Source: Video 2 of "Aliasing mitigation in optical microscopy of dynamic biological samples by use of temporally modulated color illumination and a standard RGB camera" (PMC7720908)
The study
The authors test a way of sampling moving samples in time. Coloured LEDs are modulated during each exposure of an RGB colour camera, the colour channels are unmixed, and an image series is computed by projection on B-spline functions. It is compared with stroboscopic imaging (one short light pulse per frame).

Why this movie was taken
To try the method on a living sample in bright-field transmission microscopy. It shows the beating heart of a 3-dpf zebrafish larva, anaesthetised with tricaine and embedded in agarose, 20x water-dipping lens. There is no fluorescent marker; grey levels are transmitted light. After a title card, four labelled panels: Stroboscopic (top left), Degree 0 (top right), Degree 1 (bottom left), Degree 2 (bottom right); the degree is that of the B-spline. The acquisitions were repeated one after another, so panels need not show the same heartbeats. Exposure 60 ms per camera frame; a clock in ms is printed bottom left (playback speed and any repeats are not stated). Scale bar 100 µm. The paper does not name the heart chamber or other structures.

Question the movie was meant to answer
How does the beating heart look, in sharpness and motion, under each of the four sampling schemes?

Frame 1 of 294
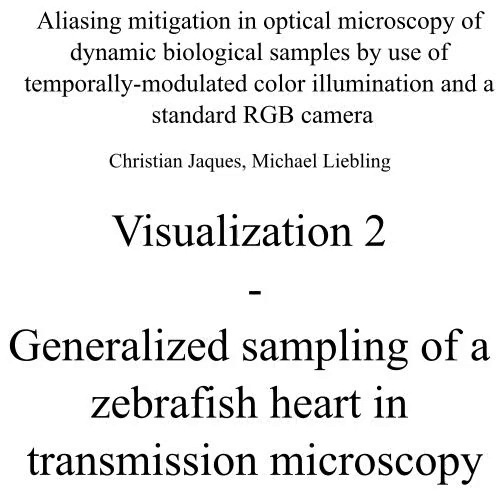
The heart of a 3-day-old zebrafish larva is a looped pump with two main chambers. From other work, blood enters the atrium from the sinus venosus, crosses the atrioventricular canal into the ventricle, and leaves through the outflow tract. Each wall is a thin myocardium lined by endocardium. Pacemaker cells at the venous pole start each beat; excitation spreads across the atrium, slows at the canal, then crosses the ventricle, so the atrium contracts first and helps fill it. In each cardiomyocyte, depolarisation admits calcium, which makes the sarcomeres shorten.

Such hearts typically beat two to three times a second, so a 60 ms exposure would cover roughly an eighth to a fifth of a cycle, enough for walls and especially nucleated red cells to move. The experiment asks how a short light pulse and three B-spline schemes render that motion. Tricaine, a sodium-channel blocker, stills the body muscle, and the heart normally keeps beating at anaesthetic doses, though it may slow. The larva is transparent, so refraction and absorption by tissue and blood should provide the contrast.

This frame is only the title card: no heart is visible, so its rate, rhythm and phase are still unknown.

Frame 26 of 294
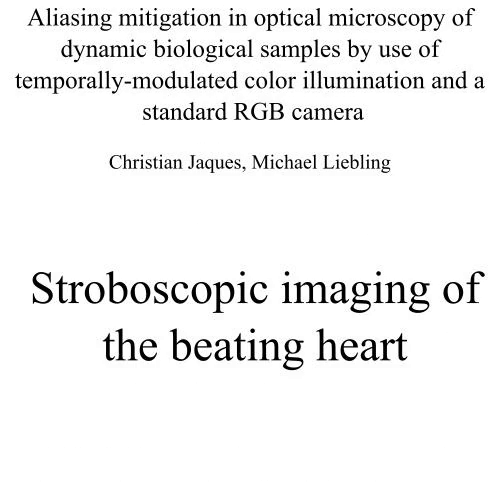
The heart is still not shown: a second card announces stroboscopic imaging of the beating heart, so nothing can yet be said about its rate, rhythm or chamber order.

The card does tell us how to read the heart when it appears. A short pulse should catch the walls and blood cells nearly still, but whatever they do between pulses goes unrecorded. If successive pulses are about 60 ms apart, a heart beating two to three times a second would be caught at roughly six to eight phases per beat. That would probably be enough to follow filling and emptying. In other zebrafish work, the atrioventricular cushions or valve leaflets and the red cells move much faster than the chamber walls, so they could jump between images, and the apparent direction of blood cells could mislead.

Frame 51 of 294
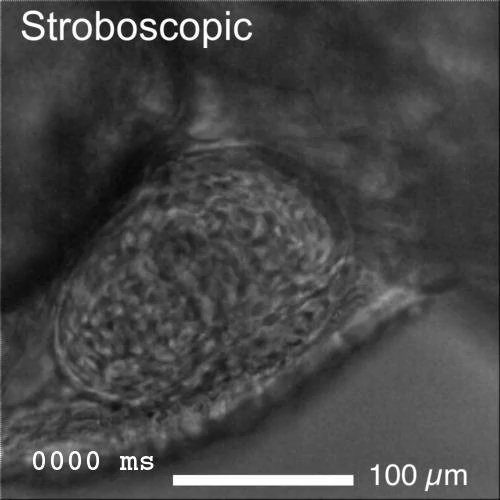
The heart now appears as a blood-filled, thin-walled organ, held in one instant at 0 ms. An oval roughly 160–180 µm long is bounded by a fine edge, clearest at its lower-left end, which is probably the myocardium with its endocardial lining. Inside, densely packed grains several micrometres across are about the right size for nucleated red cells, though wall cells above and below the focal plane may add to the texture. The pulse was short enough to keep many of them distinct.

The oval may hold one large chamber or parts of both, overlapping in projection: faint curved lines cross its interior, but no valve or canal can be identified. Its rounded, crowded outline would suit a well-filled chamber, yet one image cannot separate filling from the start of contraction. The cellular band beneath is probably pericardial or body wall, bordering either yolk or the outside medium. Rate and chamber order still await later phases.

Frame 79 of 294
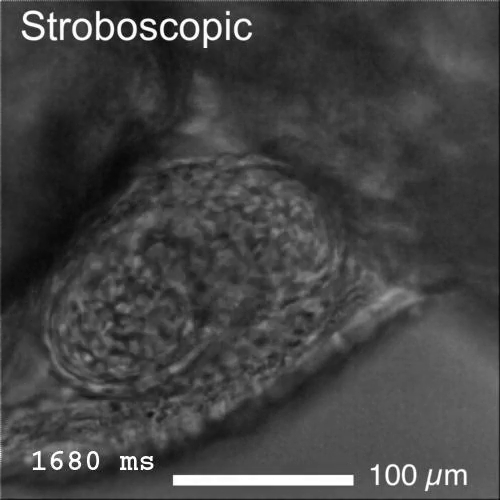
The heart is beating about three times a second, and its two compartments empty in turn. The same sequence repeats roughly every 325 ms, about five beats in this recording. The upper edge starts inward first, at 60, 360, 720, 1020 and 1380 ms, while the lower-left chamber is still broad, and it travels about 9 µm. The lower-left free wall then retreats about 24 µm, presumably as calcium-driven sarcomere shortening expels blood, and is furthest in near 180, 480, 840, 1140 and 1500 ms, some 70 ms after the upper edge. It springs back faster than it contracted, by about 17 µm in 50 ms. At 300, 660, 960, 1320 and 1620 ms the chamber is rounded and packed with grains, probably red cells. The bordering band hardly moves.

A curved boundary separates this chamber from the rest of the oval, favouring two overlapping compartments over one large chamber. It shifts by about 11 µm in the same direction as the free wall, so part of that wall's stroke is displacement of the whole chamber. Upper first, then lower-left, would suit atrium above and ventricle at lower left, but no valve is visible and the naming is tentative.

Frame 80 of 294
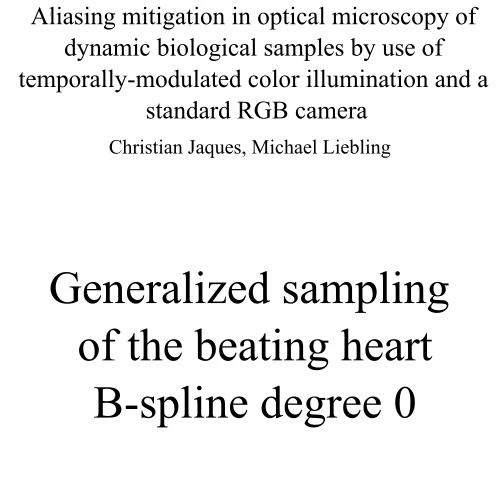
The heart is out of view: a card announcing B-spline degree 0 ends the stroboscopic sequence, so this interval adds nothing on rate, rhythm or chamber identity. The heart next shown was recorded separately, so its beats need not match those just seen.

A degree-0 spline is a box in time, so each image should approximate an average of the heart over its sampling interval, probably the 60 ms exposure. Blur then becomes a rough guide to speed. The lower-left free wall just covered about 13 µm in 60 ms in mid-contraction and up to about 18 µm in 60 ms while refilling, so it should smear by that much at those moments and sharpen near its turning points. Circulating red cells should lose their grain during fast filling or ejection, whereas wall cells and bordering tissue that barely move should keep theirs. That could help separate blood from tissue in the granular texture.

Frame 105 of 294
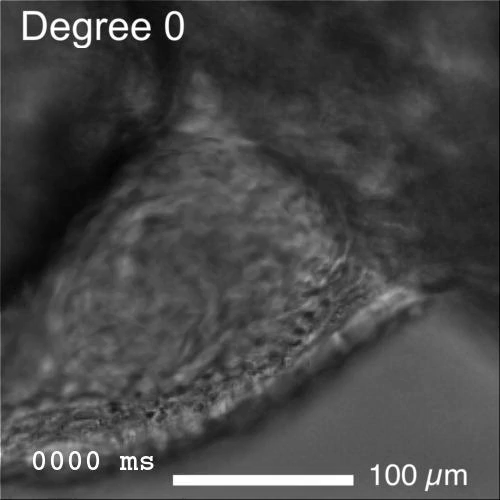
The heart is back at 0 ms of a separate recording, with the same thin-walled oval, about 160 µm long, that the stroboscopic pulse showed. The lower-left chamber looks broad and rounded, so it is probably fairly full, though one image cannot tell late filling from early contraction.

The grains inside the oval are softer than in the first stroboscopic image and partly merge into short, curved streaks. The cellular band beneath keeps crisp dark spots and fine lines, especially at the lower-right margin. This contrast suggests that the interior, probably red cells and moving wall, shifted during sampling while the pericardial or body wall stayed nearly still. It mildly supports reading much of the interior grain as blood, but tissue outside the focal plane or the unmixing could also soften it.

Curved lines still cross the oval, consistent with overlapping chamber walls, yet no valve or canal is identifiable. One image cannot show whether this recording keeps the roughly 325 ms cycle.

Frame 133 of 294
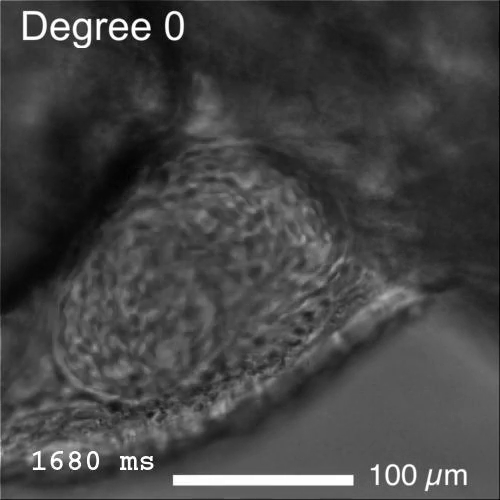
The heart keeps its rhythm, about 327 ms per beat, and blur now reports the speed of its blood. Grains soften most at 0, 660 and 1320 ms, as the lower-left chamber refills, and sharpen at 60, 360, 720, 1020, 1380 and 1680 ms, when both compartments are broad and the chamber is full. Blood probably rushes in, pauses, and moves again when the upper compartment contracts: by 120, 480, 840 and 1140 ms the upper edge has drawn in and grains stretch into streaks along the long axis. A streak gives no direction, and moving walls add to it, but the bordering band stays crisp throughout. This strengthens the reading of much of the grain as red cells.

The lower-left chamber is smallest near 240, 540, 900 and 1200 ms, roughly 75 ms after the upper edge is furthest in. At 540 ms the upper edge is still low because that compartment is only starting to refill, so the overlap does not contradict alternation. The order again suits atrium above and ventricle at lower left. The inner boundary also shifts by about 11 µm in the same direction as the free wall, so the chamber moves bodily as well as shrinking.

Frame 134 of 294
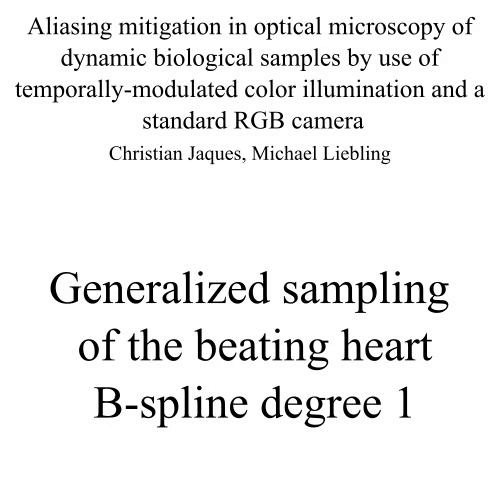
The heart is out of view again: a card announcing B-spline degree 1 closes the degree-0 recording, so no new beat can be read and the chambers are still named only tentatively. The next beats come from a separate acquisition, and should be compared with the last set by phase of filling, not by clock time.

A degree-1 spline is a triangle in time that overlaps its neighbours, so each image probably draws on more than one exposure, with weights that may be negative. Red cells crossing the heart during fast flow could then leave doubled or contrast-reversed traces, which should not be taken for extra cells, valve leaflets or a second wall. Blood and wall that pause in a full chamber should still look sharp, as they did at 1680 ms. If grain again fades and returns with filling while the bordering band stays crisp, the case for red cells would strengthen.

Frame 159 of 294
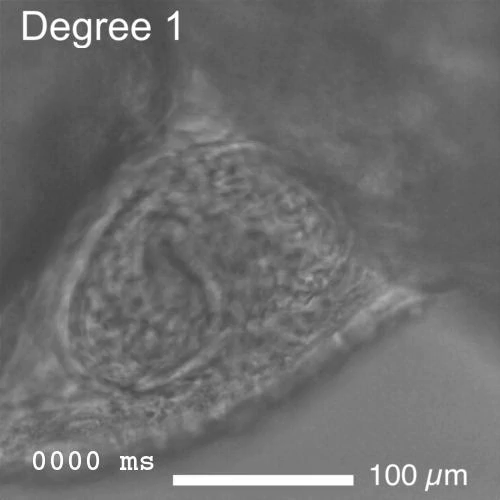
The heart returns at 0 ms of its third recording with the lower-left chamber rounded, about 85 µm across, but only partly filled: its free wall stands roughly 10 µm inside the fullest outline of the earlier recordings, leaving a pale margin outside it. Its grains are fairly distinct and no clear doubled or reversed traces stand out. That could mean that blood and wall were moving slowly, but the first image of a reconstructed series may have altered contrast, so it is weak evidence of a pause. One image cannot show whether the chamber is filling or emptying.

The chamber's inner boundary is now traceable: a thin curved line runs down through the middle of the oval, and another closes the chamber below. These are probably folded myocardium with its endocardial lining, seen edge-on, and they strengthen the case for two compartments. The boundary fades toward the upper part of the oval, where the compartments might communicate, but overlap or focus could explain that, and no valve is identifiable.

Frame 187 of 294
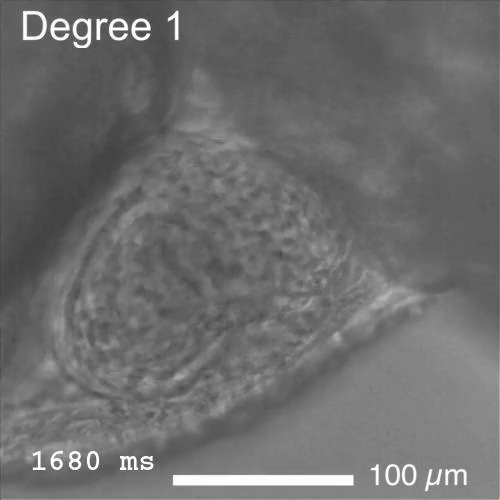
The two compartments again trade blood, about every 329 ms and in the same order. The upper edge is furthest in, by about 8 µm, near 180, 540, 840, 1200 and 1500 ms, while the lower-left chamber is still large or just starting to shrink. The lower-left free wall is furthest in some 80 ms later, near 300, 600, 960, 1260 and 1620 ms, with the upper compartment broad again. Upper first, lower-left second, still favours atrium above and ventricle at lower left.

The inner boundary does not stay put: it shifts by about 11 µm in the same direction as the free wall, whose stroke is about 20 µm, while the bordering band is still. The lower-left chamber therefore both narrows and moves bodily with each beat, perhaps pulled by its attachments to the other chamber and the outflow tract.

Grains are most distinct at 420 and 1080 ms, when both compartments are broad and the upper one has not yet drawn in. They streak along the long axis at 540 and 840 ms, after it has. Flow probably pauses at fullness and is fast as the upper compartment empties and lower-left ejection begins, further support for red cells. No clear doubled traces appear.

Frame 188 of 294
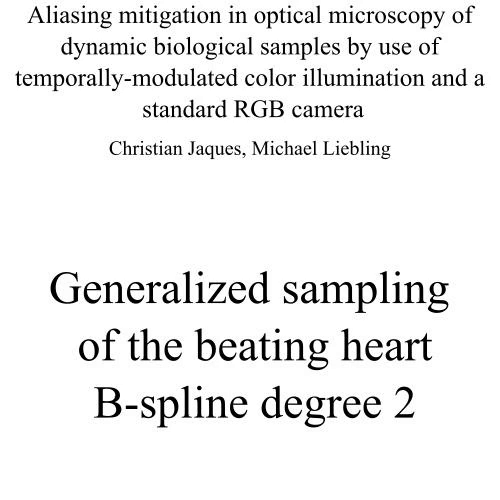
The heart is hidden again behind a card announcing B-spline degree 2, so no new beat can be read and the chambers keep only tentative names. The final recording is another separate acquisition.

A degree-2 spline is a smoother, wider bell in time, spanning about three sampling intervals. Fast red cells may therefore again leave faint ghosts beside their true positions, although none were clear under degree 1.

The main test is whether the same order recurs: the upper compartment draws in, the lower-left chamber follows less than 100 ms later, and both then wait before the next beat. In other zebrafish work, excitation reaches the ventricle after a delay so that the two chambers contract and relax alternately (PMC8771564). Images every 60 ms can show that delay only as one or two steps, and the wider spline will blur it further.

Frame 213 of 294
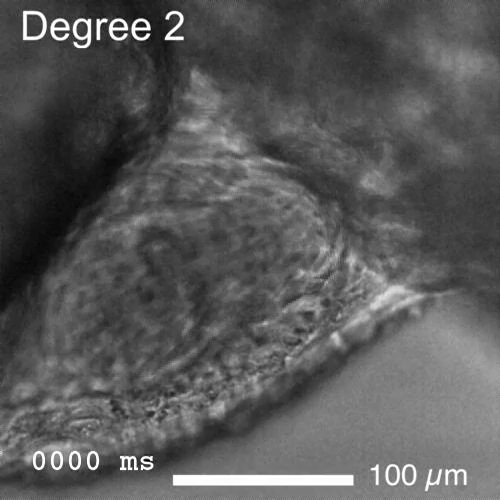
The heart begins its fourth recording at 0 ms with the same thin-walled oval, about 165 µm long. The upper compartment's edge is drawn in, with fine lines left outside it, while the lower-left wall bows outward. This is how the heart looked in the earlier recordings when the presumed atrium contracted against a filled ventricle, though one image gives no direction.

Grains inside the oval are soft and low in contrast, whereas the cellular band beneath keeps crisp dark spots. Blood and wall probably moved during the wider sampling window, but a smoother spline could also soften fine detail. No clear ghosts stand out.

A dark, hook-shaped arc about 25 µm across lies inside the oval near the upper end of the inner boundary, where I suggested the compartments might communicate. It could be a fold of wall or the rim of the atrioventricular canal, but a group of red cells is equally possible. If it persists through later phases, wall becomes more likely.

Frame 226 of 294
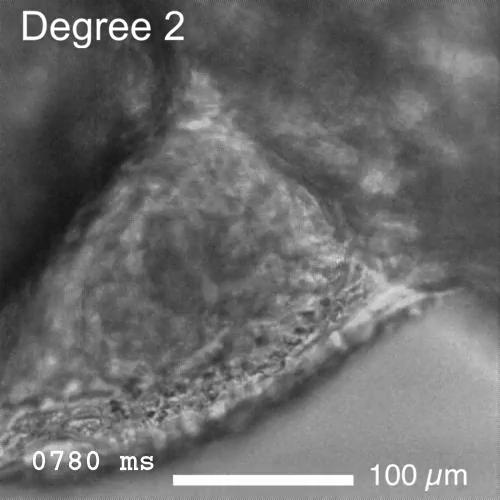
The two compartments take turns emptying in the order seen before: the upper one is drawn in at 0, 360 and 660 ms, and the lower-left one has withdrawn at 120, 480 and 780 ms, when the upper is broad again. From 0 to 780 ms the free wall retreats about 20 µm and the upper edge rises while the bordering band stays put. The inner boundary moves by about 10 µm in the same direction as the free wall, so exchange of blood and displacement of the lower-left chamber both contribute.

At 240 and 600 ms both look well filled and their grains, probably red cells, sharpen, suggesting a pause in flow; by 360 and 660 ms the upper has drawn in. At 540 ms the lower-left chamber is refilling. Upper contraction, lower-left contraction, refilling, then rest suits atrium above and ventricle at lower left, still a tentative naming. The recurrence gives about three beats per second.

The hook fades at 120 and 240 ms; a similar arc at 660 ms hints at moving wall, perhaps the canal.

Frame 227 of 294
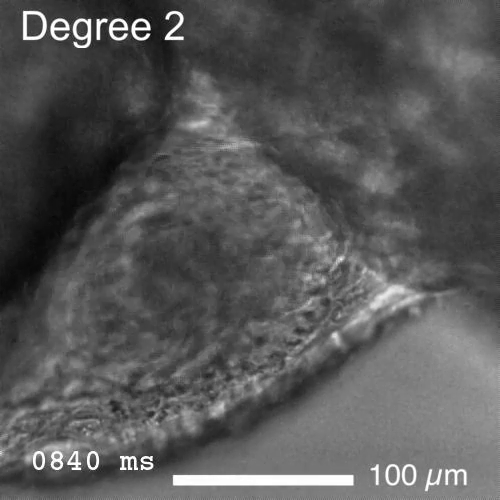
The lower-left chamber is starting to refill. Within 60 ms its free wall moves outward by about 8 µm, while the band of body or pericardial wall beneath stays in place. The upper compartment remains broad and shows no clear inward stroke, so the likeliest driver is relaxation. Calcium is probably being cleared from the cardiomyocytes, letting the wall recoil and blood enter before the upper chamber contracts. That order suits a ventricle at lower left in early filling, though the naming stays tentative.

Grains near the upper edge now form fine streaks, and faint curved ones appear low in the lower-left chamber. Red cells are probably already moving, but wall motion could contribute. The outside medium darkens too, so the heart's overall dimming does not report more blood.

A bright arc with a dark lower edge sharpens again at the upper end of the inner boundary. Its return there favours wall, possibly the canal rim, over a passing group of cells.

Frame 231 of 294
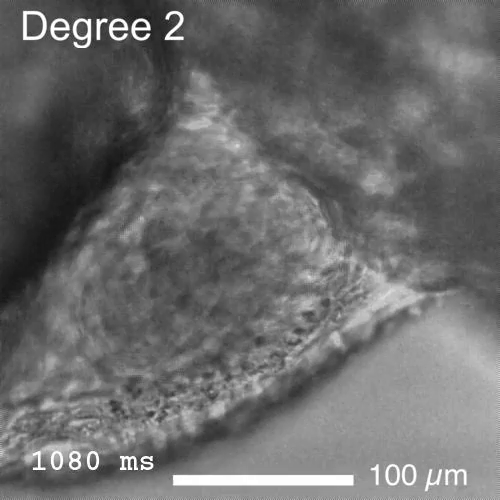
The heart completes filling and begins the next beat. At 900 ms both compartments are broad and their grains regain definition, so blood and wall probably pause briefly, as at 240 ms. By 1020 ms the upper compartment has drawn in, its edge about 10 µm lower, while the lower-left chamber stays large and streaks run along the oval's long axis. The upper muscle is probably contracting and pushing blood into its neighbour. By 1080 ms a faint arc at lower left suggests that chamber's wall is starting inward, though blur leaves this uncertain. This order supports atrium above and ventricle at lower left.

Upper contraction appears near 0, 360, 660 and 1020 ms, or about three beats per second at 60 ms resolution, so the pacemaker rhythm looks roughly regular.

The hook fades at 900 ms and returns at 960–1020 ms. Its recurrence with the beat favours moving wall, possibly the canal, although packed red cells could mask it during the pause.

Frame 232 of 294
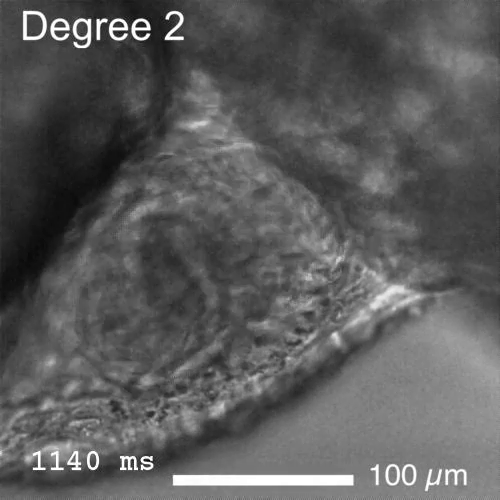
The lower-left chamber is now contracted while the upper one refills. Its free wall, only a faint arc at 1080 ms, is clear at almost the same inward position, so most of its stroke was probably already over and the wall is slowing near the end of ejection. A pale band several micrometres wide now marks the inner boundary, probably contracted myocardium seen edge-on. Beyond it, the upper compartment has broadened and regained a fine upper edge, with short streaks beneath suggesting inflow of red cells, though moving wall could add to them.

The lower-left chamber was also withdrawn at 120 and 780 ms, each time about 120 ms after upper contraction (0, 660 and now 1020 ms). This repeated order, at 60 ms resolution, strengthens the tentative naming of atrium above and ventricle below.

The hook persists and now caps the inner boundary, so it may be part of the ventricular wall rather than the canal. Since it faded at 120 ms in a similar phase, its visibility does not follow the beat strictly.

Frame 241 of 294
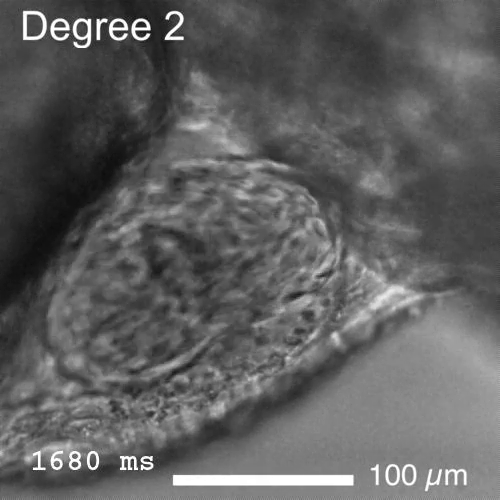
The heart completes one more beat and starts another, in the same chamber order. The lower-left chamber refills after 1140 ms, the upper one is drawn in by 1320 ms, and the lower-left has contracted at 1440 ms. At 1560 ms both are broad with sharp grains, the same brief pause in flow seen at 900 ms. By 1680 ms the upper edge is about 7 µm lower than at 1140 ms, while the lower-left free wall stands about 15 µm further out, as expected if atrial muscle is squeezing blood into a relaxed ventricle.

Upper contraction thus recurs near 0, 360, 660, 1020, 1320 and 1680 ms, five cycles averaging about 336 ms. The pacemaker is therefore driving close to three regular beats per second despite tricaine, and the naming gains support.

Red cells probably form the streaks along the oval at 1680 ms; their unusually strong contrast may come from reconstruction at the series' end. The hook fades at 1200 and 1560 ms but returns to the same place, favouring wall, still unidentified.

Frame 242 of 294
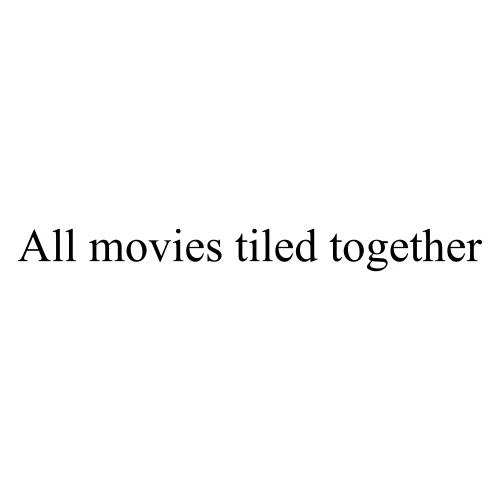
The heart is out of view behind a card announcing all the movies tiled together, so no new beat can be read, and the atrium-above, ventricle-below naming stays tentative.

The tiled panels should repeat the four recordings side by side. They will share a clock but not a heartbeat, so chambers at different phases in different panels would not mean the heart's two sides are out of step. Each recording already showed nearly the same cycle, about 325 ms under stroboscopic light and 327 to 331 ms under degrees 0 to 2. The pacemaker therefore kept a steady rhythm across acquisitions, with no sign that tricaine was progressively slowing it. At that rate a cycle holds only five or six 60 ms steps, so the delay between the chambers' contractions can be placed only coarsely within one beat. A wall fold that returns to the same place in every panel would also be better supported as anatomy than as a reconstruction ghost.

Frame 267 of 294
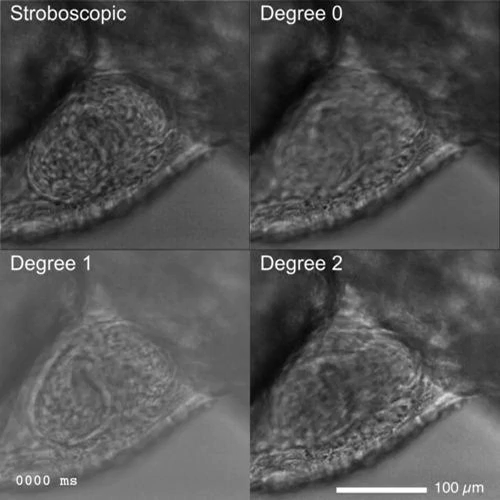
The heart is caught at 0 ms of all four recordings, at apparently different phases of its beat. Because these are separate acquisitions, this is not a loss of coordination. Under stroboscopic light both compartments are broad and packed with distinct grains, probably red cells. Under degree 2 the upper compartment's edge lies inward, with fine lines outside it, as when the presumed atrium contracts. Under degree 0 the grains and lower-left wall are soft while the bordering band stays crisp, so blood and wall were probably moving.

Under degree 1 the lower-left chamber is the most completely outlined, by a pale wall several micrometres thick on its free side and a curved inner boundary. That boundary continues upward into a dark fold close to where the degree-2 hook lies, which favours anatomy over a reconstruction ghost. The fold is not distinct in the other two panels, so canal rim and ventricular wall both remain possible. One time point cannot test the roughly 336 ms cycle.

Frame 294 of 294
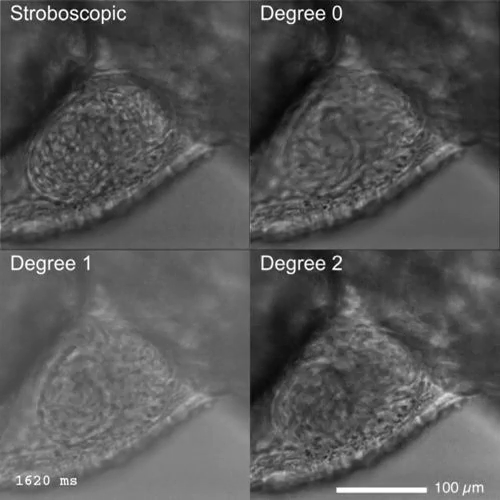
The heart keeps beating in all four panels, which replay the four recordings step by step, so they add no new beats but let the rhythms be compared. Each repeats the same sequence about every 325 to 331 ms, a difference under 2%, too small to show slowing. In every panel the upper compartment draws in, the lower-left chamber withdraws within about 100 ms, then refills before the next beat. This steady order supports atrium above and ventricle at lower left, though no valve confirms it.

In the stroboscopic panel the lower-left chamber is withdrawn at 540 and 840 ms and full at 960, 1320 and 1620 ms. Its wall does much of its inward stroke within 60 ms, and its return is faster still, suggesting quick relaxation. At 1620 ms that chamber is full and the upper compartment is only beginning to draw in. At the same clock time the lower-left chamber is still withdrawn beside a broad upper compartment under degree 1, and is refilling under degree 0.

A hooked line also appears under degree 0 at the inner boundary's upper end, so a wall fold is better supported than a ghost, though canal and ventricular wall remain unresolved.

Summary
The heart works as two muscular chambers in series that empty and fill in turn, passing nucleated red cells between them. All four recordings show the same beat: 325 ms under stroboscopic light and 327, 329 and 331 ms under degrees 0, 1 and 2, about three regular beats per second. Tricaine is not visibly slowing it; in other work it left the rate of 2- to 3-day embryos unchanged (PMC13498993). In each beat the upper compartment draws in first, its edge moving about 8–9 µm. The lower-left chamber follows and is smallest roughly 70–80 ms after the upper one. It then refills quickly, and both wait before the next beat. This order suits atrium above and ventricle at lower left, but the naming is tentative because no valve was identified.

The lower-left free wall moves 20–24 µm while the bordering pericardial or body wall stays still. The inner boundary also shifts, by about 11 µm in the same direction, so the chamber both narrows and moves bodily. Grains sharpen when both compartments are broad, just before upper contraction, and blur or streak during refilling and exchange.

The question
Largely answered for sharpness and motion. Stroboscopic light keeps grains and a fine wall distinct at every phase of the beat (frames 51–79), but motion between pulses is unrecorded. Degree 0 makes detail follow the beat: relative to the still band, fine contrast inside the heart is roughly 0.5 to 0.75, against about 0.9 to 1.05 under stroboscopy. It is lowest as the chamber refills and highest in the pause (frames 105–133). Degree 1 keeps more interior detail relative to its band, about 0.8 to 1.0, and outlines the chamber clearly, although the whole panel is low in contrast (frames 159–187). Degree 2 is the softest, about 0.5 to 0.65 apart from its last image, yet the alternating beat is still easy to follow (frames 213–241).

These values do not rank the schemes for accuracy, because ghosts can count as detail and display contrast differs. The first image under degree 1 and the last under degree 2 are unusually contrasty, probably from reconstruction at the ends of a series. The tiled section replays the same recordings (frames 267–294). Smoothness of playback was not judged.

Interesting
1. The presumed ventricle seems to refill mostly before the atrium contracts. Under stroboscopic light its free wall returns about 17 µm in some 50 ms, pauses, then moves only 3–4 µm further out as the upper compartment draws in. Other work holds that end-diastolic volume in zebrafish depends largely on atrial contraction (PMC8771564). Elastic recoil could explain the early return, but wall position in one plane is not volume and includes displacement. Confidence is moderate for the timing and low for volume. High-speed light-sheet volumes with labelled myocardium and red-cell tracking would test it.

2. The lower-left chamber shifts toward the upper compartment as it contracts, since its free wall and inner boundary move the same way. It may be pulled by the outflow tract or pericardial attachments, or occupy space left by the emptied upper chamber; overlap in projection could exaggerate it. Confidence is moderate for the shift and low for the cause. Phase-resolved imaging of the whole labelled heart would separate shortening from displacement.

3. A hooked fold recurs at the inner boundary's upper end, with similar lines in the degree 0 and degree 1 panels. It is probably wall, either canal rim or ventricle, and its fading may reflect focus or masking by red cells. Confidence is moderate for wall and low for identity. Endocardial and myocardial labels in a focal series would settle it.

